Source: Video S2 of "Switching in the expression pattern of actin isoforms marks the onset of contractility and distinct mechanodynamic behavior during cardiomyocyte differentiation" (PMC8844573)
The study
The authors compare human pluripotent stem cell-derived cardiac cells at different stages of differentiation (progenitors, immature cardiomyocytes called iCM, and more differentiated cardiomyocytes called mCM), looking at contraction, cytoskeletal proteins and cell mechanics.

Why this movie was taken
It is part of the description of spontaneous contraction in living monolayers, without added drug or stain. It most likely shows mCM, probably after 7 days in culture; the deposited caption gives only the video number, and the other video shows iCM. Left: phase contrast. Right: motion map of the same field, most likely the absolute grey-level difference between each frame and the one before; colour gives signal intensity (no colour bar; dark blue appears to be low and green to yellow high). The map shows change in brightness, not a fluorescent marker. Recorded at 37 °C at 25 frames per second; the clip has 254 frames and its clock runs from 00:00 to 00:10, about 10 s. Scale bar 100 µm.

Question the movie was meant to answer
Is there motion in the monolayer, and how is it distributed across the field and over time?

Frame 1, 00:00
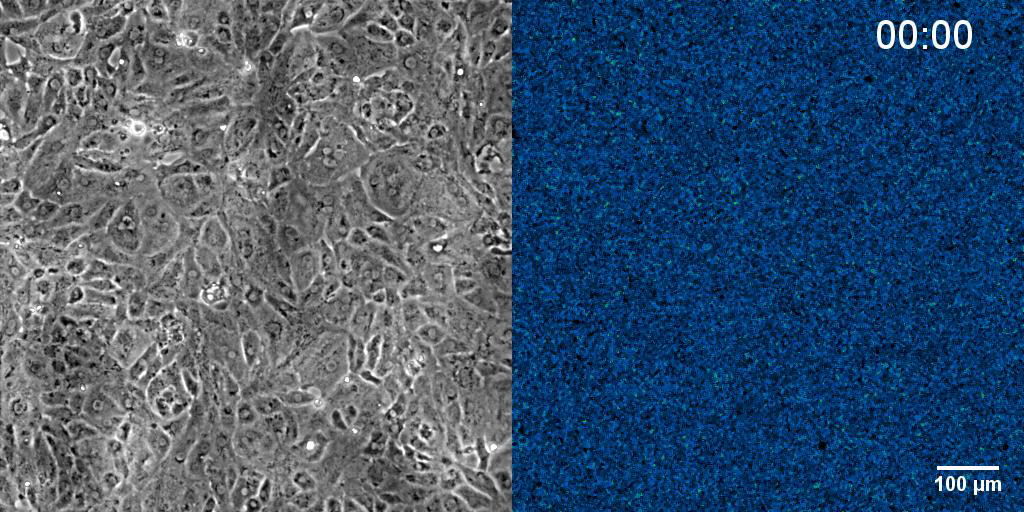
This is a confluent, living sheet of human stem cell-derived cardiac cells, most likely the more differentiated mCM. Large, flat cells with clear nuclei and nucleoli lie among patches of smaller, tightly packed ones, so the sheet is uneven in cell size and perhaps in maturity. Phase contrast cannot show which cells are cardiomyocytes or how well their sarcomeres are built.

In cardiomyocytes generally, spontaneous depolarisation opens L-type calcium channels, calcium released from the sarcoplasmic reticulum adds to the influx, and calcium binding to troponin lets myosin pull on actin. Gap junctions pass the excitation between neighbours, while adherens junctions and substrate adhesions transmit the force. Relaxation follows as SERCA and sodium-calcium exchange clear the calcium. With no drug or stain added, the movie asks whether this machinery fires by itself, and whether cells move together, in patches or alone.

At this moment the sheet is mechanically quiet: the motion map holds only fine, even speckle, probably camera noise, with no cell or group of cells standing out. Because the map reports change between frames, about 40 ms apart, it would also be dark if cells were holding a steady contraction. A pause between beats is the likelier reading, but no beat has yet been seen.

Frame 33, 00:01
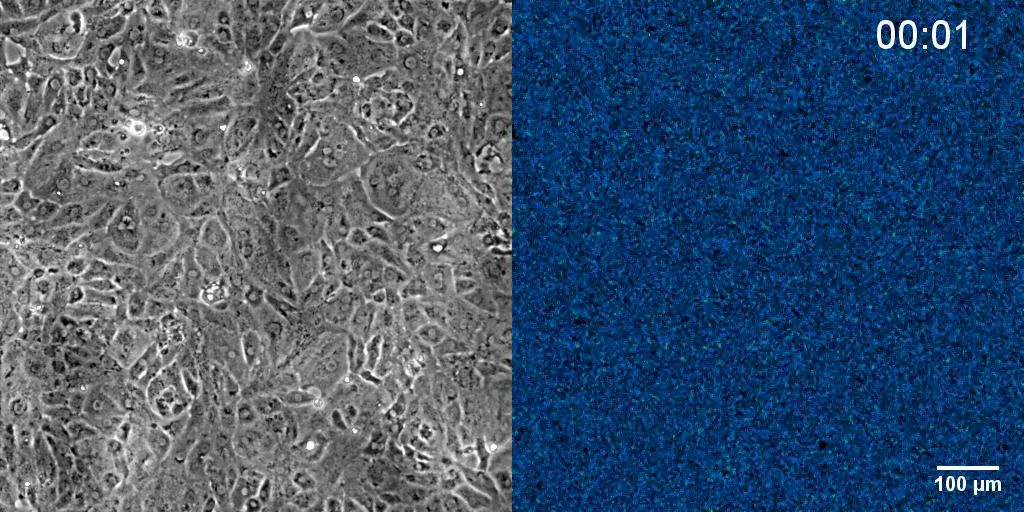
The sheet stays mechanically quiet through roughly the first second. Cell borders, nuclei and the tightly packed patches keep their positions, and the motion map still holds only even speckle that follows no cell outline, so neither a coordinated twitch nor an isolated beating cell is visible.

This makes a held beat less likely than before: stem cell-derived cardiomyocytes usually contract and relax within about a second, so a sheet caught mid-beat should have shown some relaxation by now. A constant resting tension in the actomyosin network would still be invisible here, because it produces no displacement.

The cells are probably in diastole, with cytosolic calcium low and the membrane not yet at threshold. A slow pacemaker rhythm would explain this, but so would a sheet that does not beat spontaneously, or shortening too small to rise above the noise. One quiet second cannot separate these.

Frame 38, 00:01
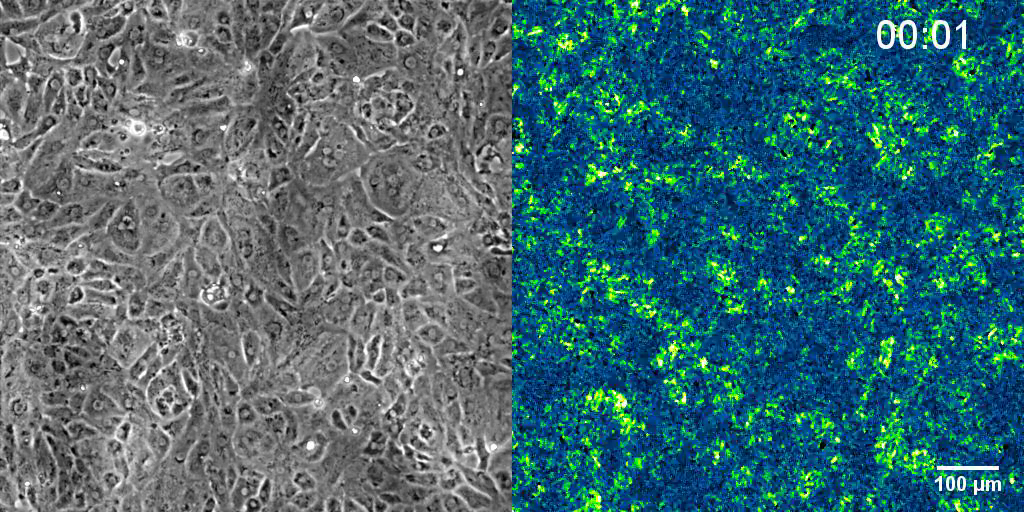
The sheet fires its first visible beat. After more than a second of quiet, a few scattered spots move, and about 40 ms later cells across the whole field, roughly 0.8 mm, are moving. Motion is already slightly weaker by the current frame. This rules out the earlier possibilities of a non-beating sheet or shortening lost in noise.

Such near-simultaneous onset suggests one action potential spreading through gap junctions, followed by calcium-triggered sarcomere shortening. In similar monolayers, conduction crosses this distance in less than one frame interval, so neither the pacemaker site nor a direction of spread can be resolved. A jolt to the dish is less likely, because motion is patchy rather than following every edge.

Motion is strong in several groups of smaller, packed cells and weaker over some large, flat ones. Those may contract less or be pulled passively, but their smooth interiors also offer little contrast. The slight dimming probably means shortening is slowing, not that force has fallen.

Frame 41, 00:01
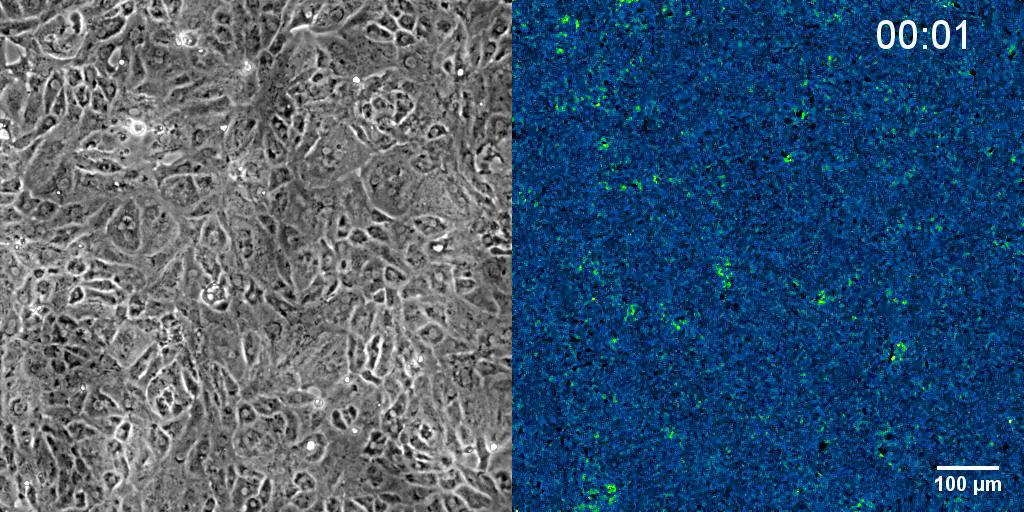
The sheet's shortening slows to a near stop together: over about 120 ms, motion fades across the whole field, with no front sweeping across it, until only a few small groups of cells still move. The map follows speed and not force, but phase contrast shows where the cells have gone: their edges are now held away from their resting positions, typically by roughly half a micrometre and by more than 1 µm in places. The sheet is therefore near peak contraction, and not a brief twitch that has already relaxed. Here calcium-activated cross-bridges pulling on actin are probably balanced by stretched neighbours, substrate adhesions and the cells' own elasticity. Calcium removal by SERCA and sodium-calcium exchange should soon allow a second, relaxation-driven burst of motion, unless relaxation is too slow to rise above the noise.

The late movers lie in places that were already active at the height of the burst, so they look like slower finishers and not newly excited cells. They may have slower calcium or myosin kinetics, or be settling passively as neighbours pull on them; the movie cannot distinguish these.

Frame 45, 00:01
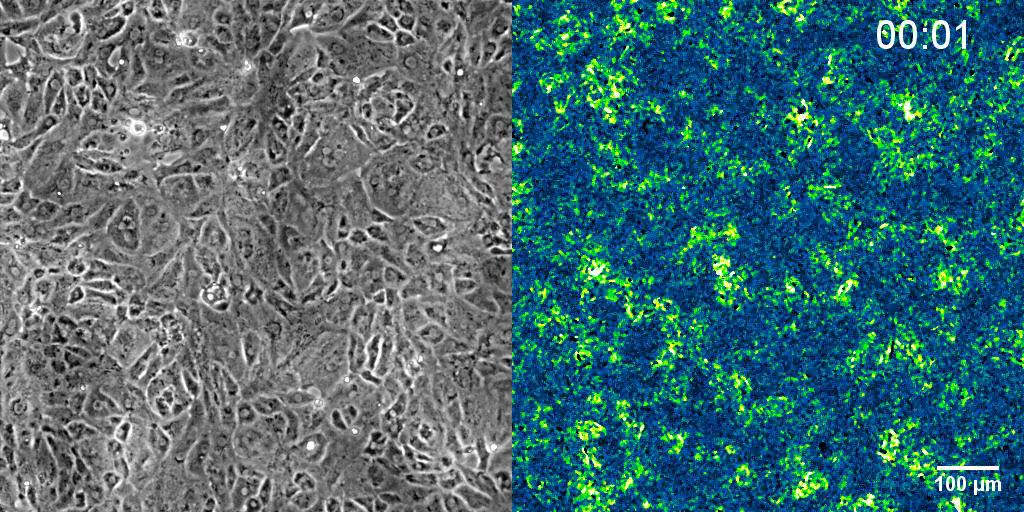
The sheet moves again after a near-standstill of only about 80 ms, and it is relaxing: in phase contrast the cell edges have begun to move back toward the positions they held before the beat, having regained about a quarter of their displacement. This is what the peak-contraction reading predicted. It excludes an already finished twitch or relaxation too slow to detect, and makes a second action potential an unlikely cause of the burst. Underneath, calcium is probably leaving troponin as SERCA and sodium-calcium exchange clear it. Cross-bridges then detach, and stretched titin, neighbours and substrate adhesions pull the cells back toward resting length.

The cells let go less synchronously than they shortened. A few groups move first, with motion somewhat stronger toward one side of the field; most of the sheet follows about 40 ms later, and groups toward the opposite side strengthen as some early ones weaken. This stagger may reflect differences in calcium removal, cross-bridge detachment or local mechanical load more than conduction.

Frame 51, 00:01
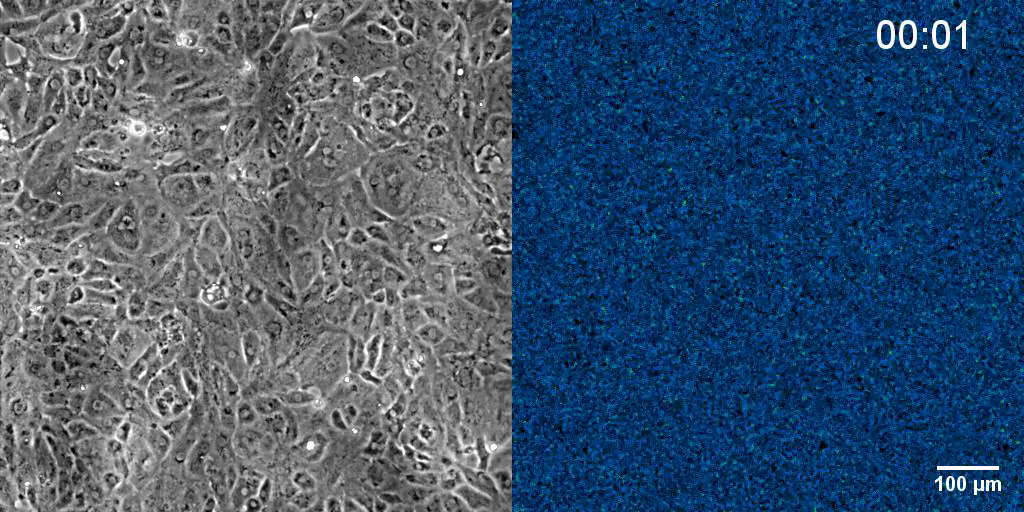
The sheet finishes the fast part of its relaxation and comes close to mechanical rest. Motion fades over about 160 ms across the whole field, leaving at most a trace in the map and then even speckle. Phase contrast shows that the cells are not quite home: their edges still sit roughly a fifth of the peak displacement away from rest, too slow a remainder for a frame-to-frame map to register. Stem cell-derived cardiomyocyte sheets are known to relax in a fast and then a slow phase, the slow one tentatively linked to sodium-calcium exchange (PMC7511828), so a slow phase is probably under way, although image compression could exaggerate it.

The pair of bursts fits a single contraction-relaxation cycle whose fast part takes roughly half a second. Most cross-bridges have probably detached as calcium fell, and elastic recoil has largely run out.

The last stage is again patchy: at least one group of cells strengthens for a frame while most others weaken, and a few scattered groups keep moving after their neighbours have stopped. No front crosses the field, so local differences in calcium removal, myosin kinetics or mechanical load remain likelier than slow conduction.

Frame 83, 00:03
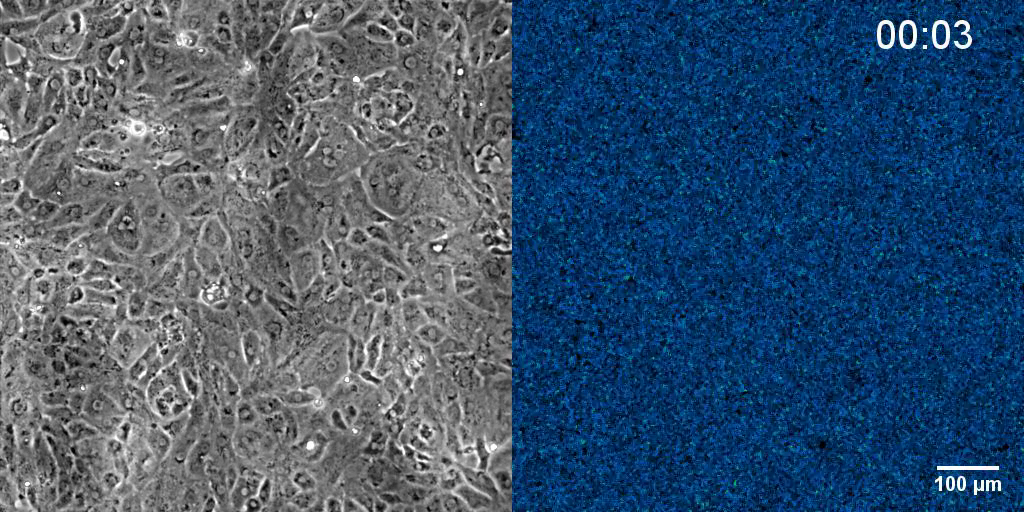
The sheet completes a slow return and then rests after its first beat. No frame of the map shows a moving cell or group for more than a second, while in phase contrast the small remaining displacement of the cell edges fades from about a fifth of its peak to a few per cent. This slow, smooth settling is what a late relaxation phase would look like, and it strengthens the reading of the two bursts as the shortening and relaxation of one beat. No group of cells visibly beats on its own in the pause, as might be expected if independent pacemakers drove uncoupled patches.

Underneath, the cells are probably in diastole, with calcium low and stores refilled. In stem cell-derived cardiomyocytes generally, weak inward-rectifier potassium current lets the funny current and sodium-calcium exchange drift the membrane toward threshold. That drift would not move the cells, so the movie cannot show it, or whether the pacemaker lies inside this field.

If beating is regular, the rate is below about 32 per minute, but one beat cannot establish a rhythm.

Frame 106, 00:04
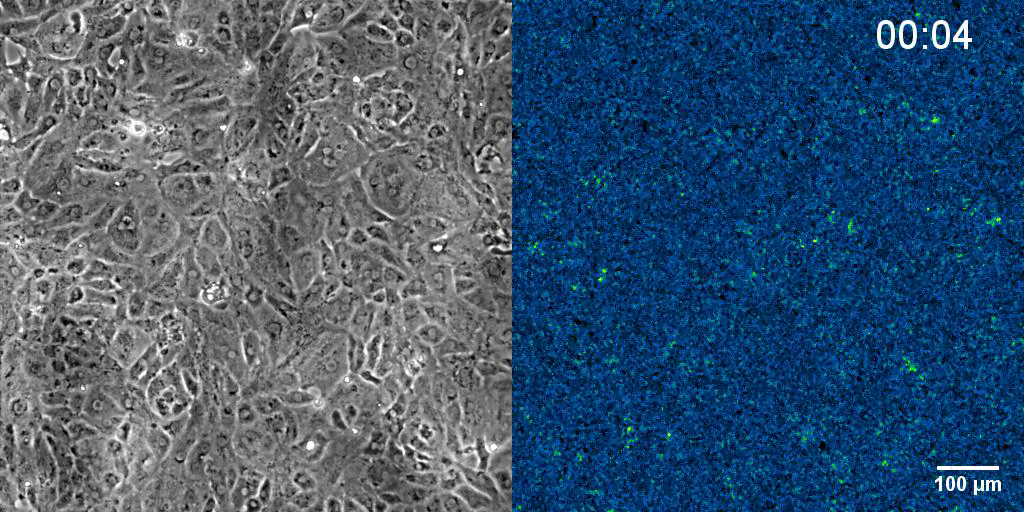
The sheet starts to move again, at the onset of its second spontaneous beat. Every frame of the pause up to the one just before is quiet; now small groups of cells move together across the field, several hundred micrometres apart. This resembles the scattered start of the first beat, so a field-wide burst should follow. Until it does, a few local twitches remain possible, but the quiet frame just before excludes the tail of a shortening that has already happened.

Widely separated cells moving within the same 40 ms fit an action potential reaching them almost simultaneously through gap junctions. The first movers are probably those whose calcium-activated shortening is fastest or least restrained, or whose edges give strong contrast; they need not be pacemakers.

The interval from the first onset is 2.8 s, or about 21 beats per minute, which suggests slow diastolic depolarisation here or in a pacemaker outside the field. A single interval cannot show regularity.

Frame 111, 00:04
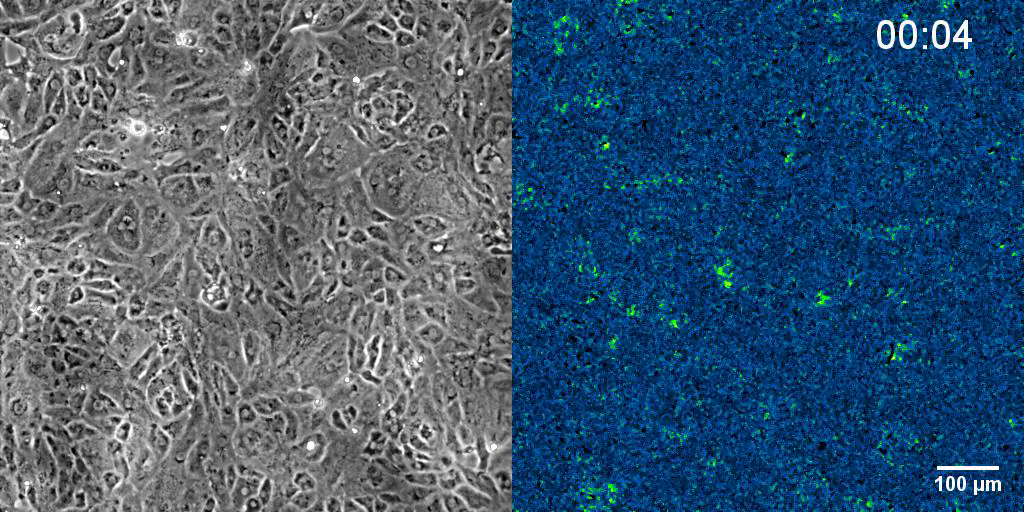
The sheet fires its second beat, which confirms the onset suspected in the last note. Within about 40 ms, cells move across the whole field; motion then fades over about 160 ms, leaving only a few scattered groups. Shortening thus starts abruptly and slows gradually, as expected if calcium rises quickly and cross-bridges then work against growing resistance from neighbours, substrate and cell elasticity. The sheet is probably nearing peak contraction, not rest, so a relaxation burst should follow.

This time course resembles the first beat, so the long pause was probably enough for channels to recover and calcium stores to refill. A repeated field-wide burst also supports shared excitation through gap junctions.

Cells differ more in how they finish than in when they start. Some late movers, including a narrow row, already move at the main onset but hold their speed for another 40–80 ms while the sheet as a whole slows, suggesting slower shortening or passive pulling by neighbours. No front is resolved, so delayed conduction is less likely.

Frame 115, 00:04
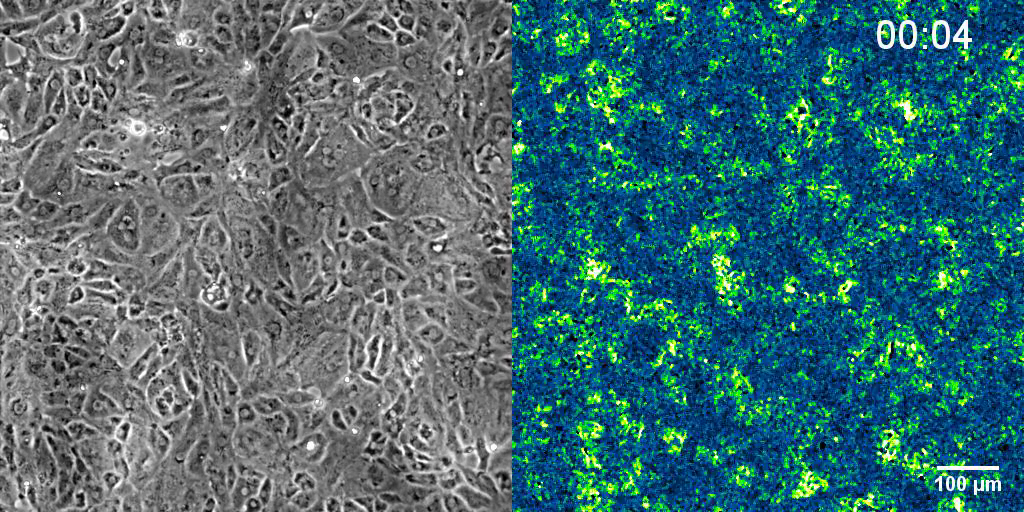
The sheet lets go of its second beat: after slowing to near-standstill for about 80 ms, its cells move again across the whole field, the relaxation burst predicted from the first beat. Phase contrast shows cell edges heading back toward their resting positions during this burst, so two beats with this paired time course are shortening-relaxation cycles and not separate excitations.

Relaxation again starts less abruptly than shortening. Some groups move first, the burst becomes field-wide about 40 ms later, and by the current frame a packed cluster has quietened while others strengthen. Excitation turns calcium on almost together, but each cell then probably relaxes at a pace set by its own calcium removal, cross-bridge detachment and mechanical load.

Several groups that were among the last to finish shortening now move most strongly late in the burst. They may have slower calcium or myosin kinetics, or be carried by neighbours. Strong edge contrast could exaggerate their motion, but would not by itself delay it.

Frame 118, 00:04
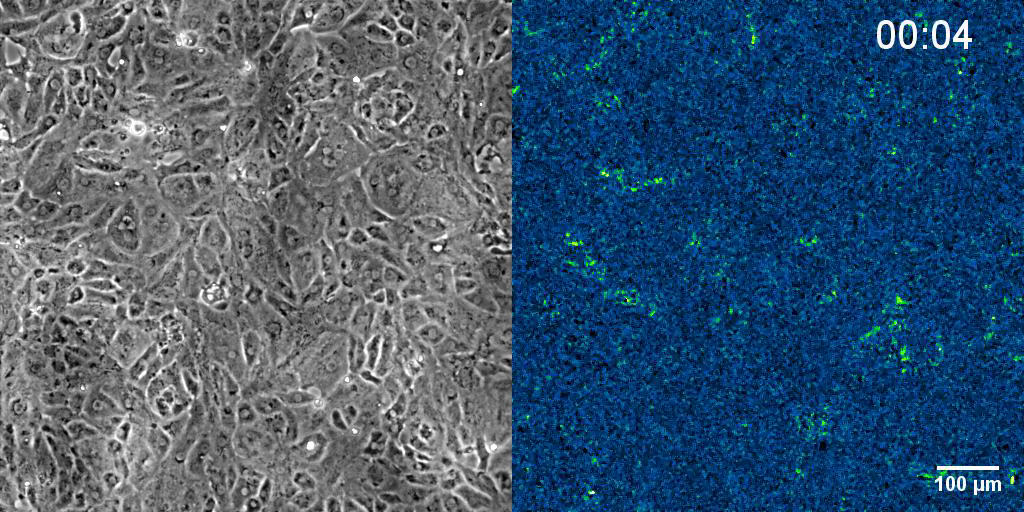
The sheet is nearly through the fast part of relaxing from its second beat. Over about 120 ms motion fades across the whole field, and only a few small groups of cells still move. Phase contrast places the cells most of the way back, with roughly a quarter of their peak displacement still to recover. With calcium probably falling low and most cross-bridges detached, the remaining elastic recoil is small, so movement is slow. The gradual slowing fits recoil running down against viscous drag in the cells and their attachments, as after the first beat.

Cells stop at different times. A strip of cells about 100 µm long moves more strongly for one frame while most of the sheet weakens, then remains among the last to settle; another group, several hundred micrometres away, also lingers, whereas a cluster that moved strongly at the start of this interval has almost stopped. No front links these places, so local calcium removal, myosin kinetics or mechanical load remains the likelier cause. The strip could also be passively carried as neighbours lengthen. Complete rest is not yet visible.

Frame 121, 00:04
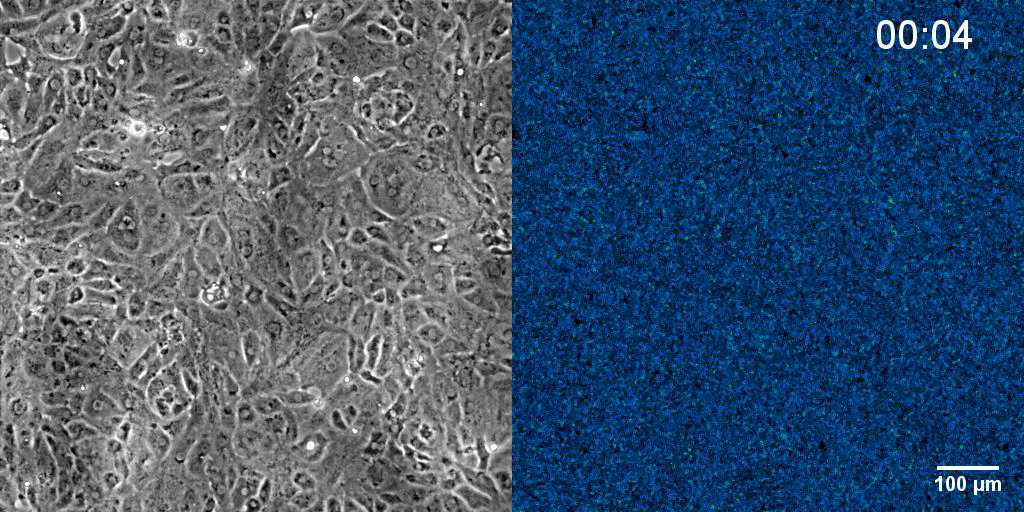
The sheet ends the visible motion of its second beat. The groups of cells that were still relaxing, including the 100 µm strip and the distant lingering group, fade to a trace near the noise within about 40 ms, and the motion map then holds only even speckle. Their lag was therefore short, more like a slightly later finish to the shared relaxation than separate local beats.

This quiet is not the pause at peak contraction, because phase contrast now shows the cells back within about a fifth of their peak displacement from rest. Most cross-bridges have probably detached, and little elastic recoil is left. The small remainder matches the one left after the first beat, as expected if a slow relaxation phase follows the fast one each time. Two beats have now ended the same way, which supports a repeatable shortening-relaxation cycle.

The cells are probably entering diastole, refilling calcium stores while the pacemaker current begins its slow drift, neither of which is visible here. If the first interval repeats, the next beat should come near clock 00:07.

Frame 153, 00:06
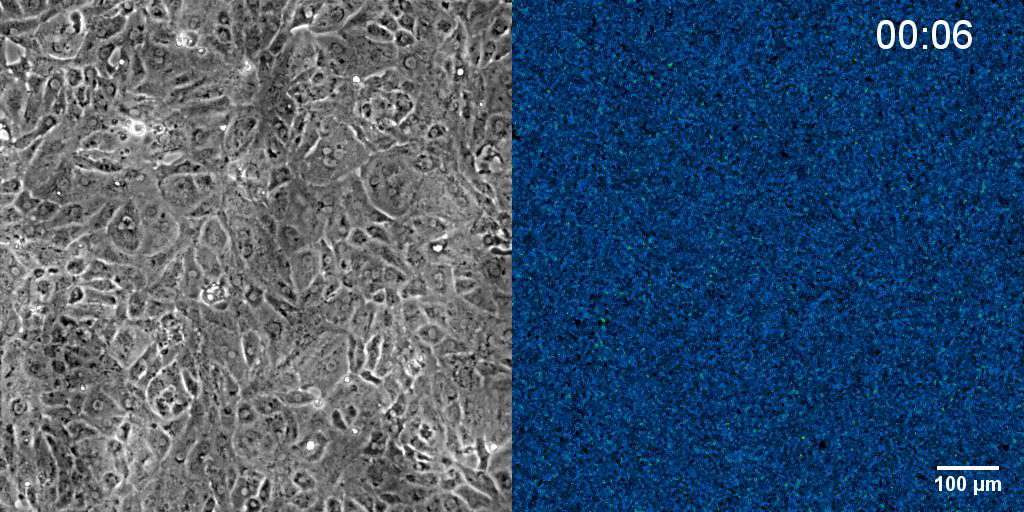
The sheet stays quiet for more than a second after its second beat, repeating the long pause that followed the first. The motion map keeps only even speckle that follows no cell outline in any frame, while in phase contrast the last small displacement of the cell edges fades smoothly to a few per cent of its peak. The late-relaxing groups stay still in the map too, which supports reading them as slow finishers of the shared beat, not as local pacemakers.

The pause also shows no aftercontraction. In cardiomyocytes generally, overloaded calcium stores can leak spontaneously after a beat, and sodium-calcium exchange can turn that leak into an extra depolarisation and twitch. The quiet here suggests that calcium is being handled without large spontaneous release, although small calcium sparks, which need not move the cells, would be missed.

The membrane is probably drifting slowly toward threshold, unseen. A third beat near clock 00:07 would be the first test of regularity.

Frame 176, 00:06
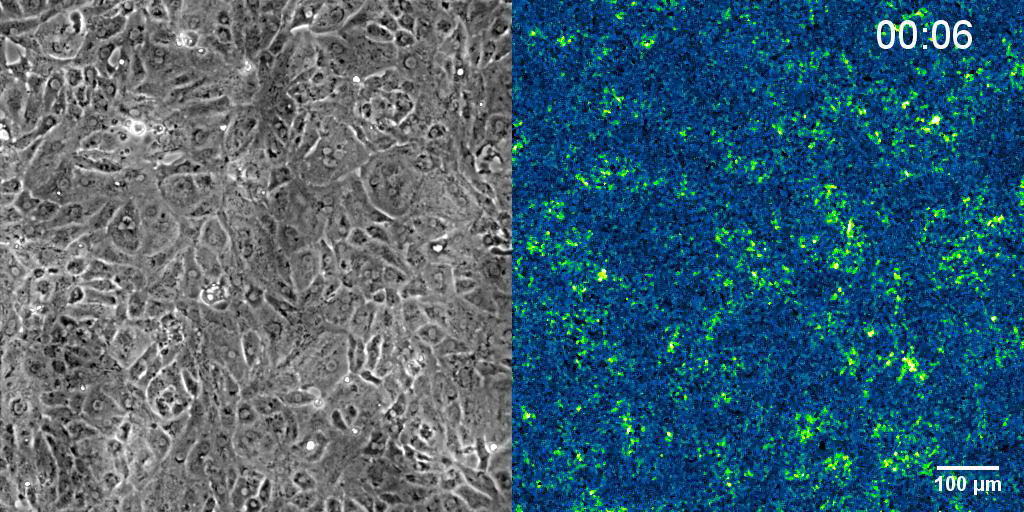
The sheet fires its third beat, close to the predicted time. The frame just before is still at rest, and now, within 40 ms, groups of cells move across the whole field. Motion that follows directly on rest must be the start of shortening, and it is still weaker than the height of the earlier beats, so it is probably still building.

Two intervals of about 2.8 s support a fairly regular rhythm of about 21 beats per minute, though two intervals say little about its variability. This fits one dominant pacemaker, inside or outside the field, whose slow diastolic drift reaches threshold after a similar delay each time. Competing pacemakers would more likely give irregular intervals or local beats.

Motion again appears in widely separated patches, as expected if gap junctions carry excitation almost simultaneously. One side of the field moves slightly more strongly than the other, as it did in the first moments of the earlier beats, which hints at a lead of a few milliseconds there or at faster shortening. The quieter areas between may shorten less or lack contrast, so they are not necessarily unexcited. A relaxation burst should follow.

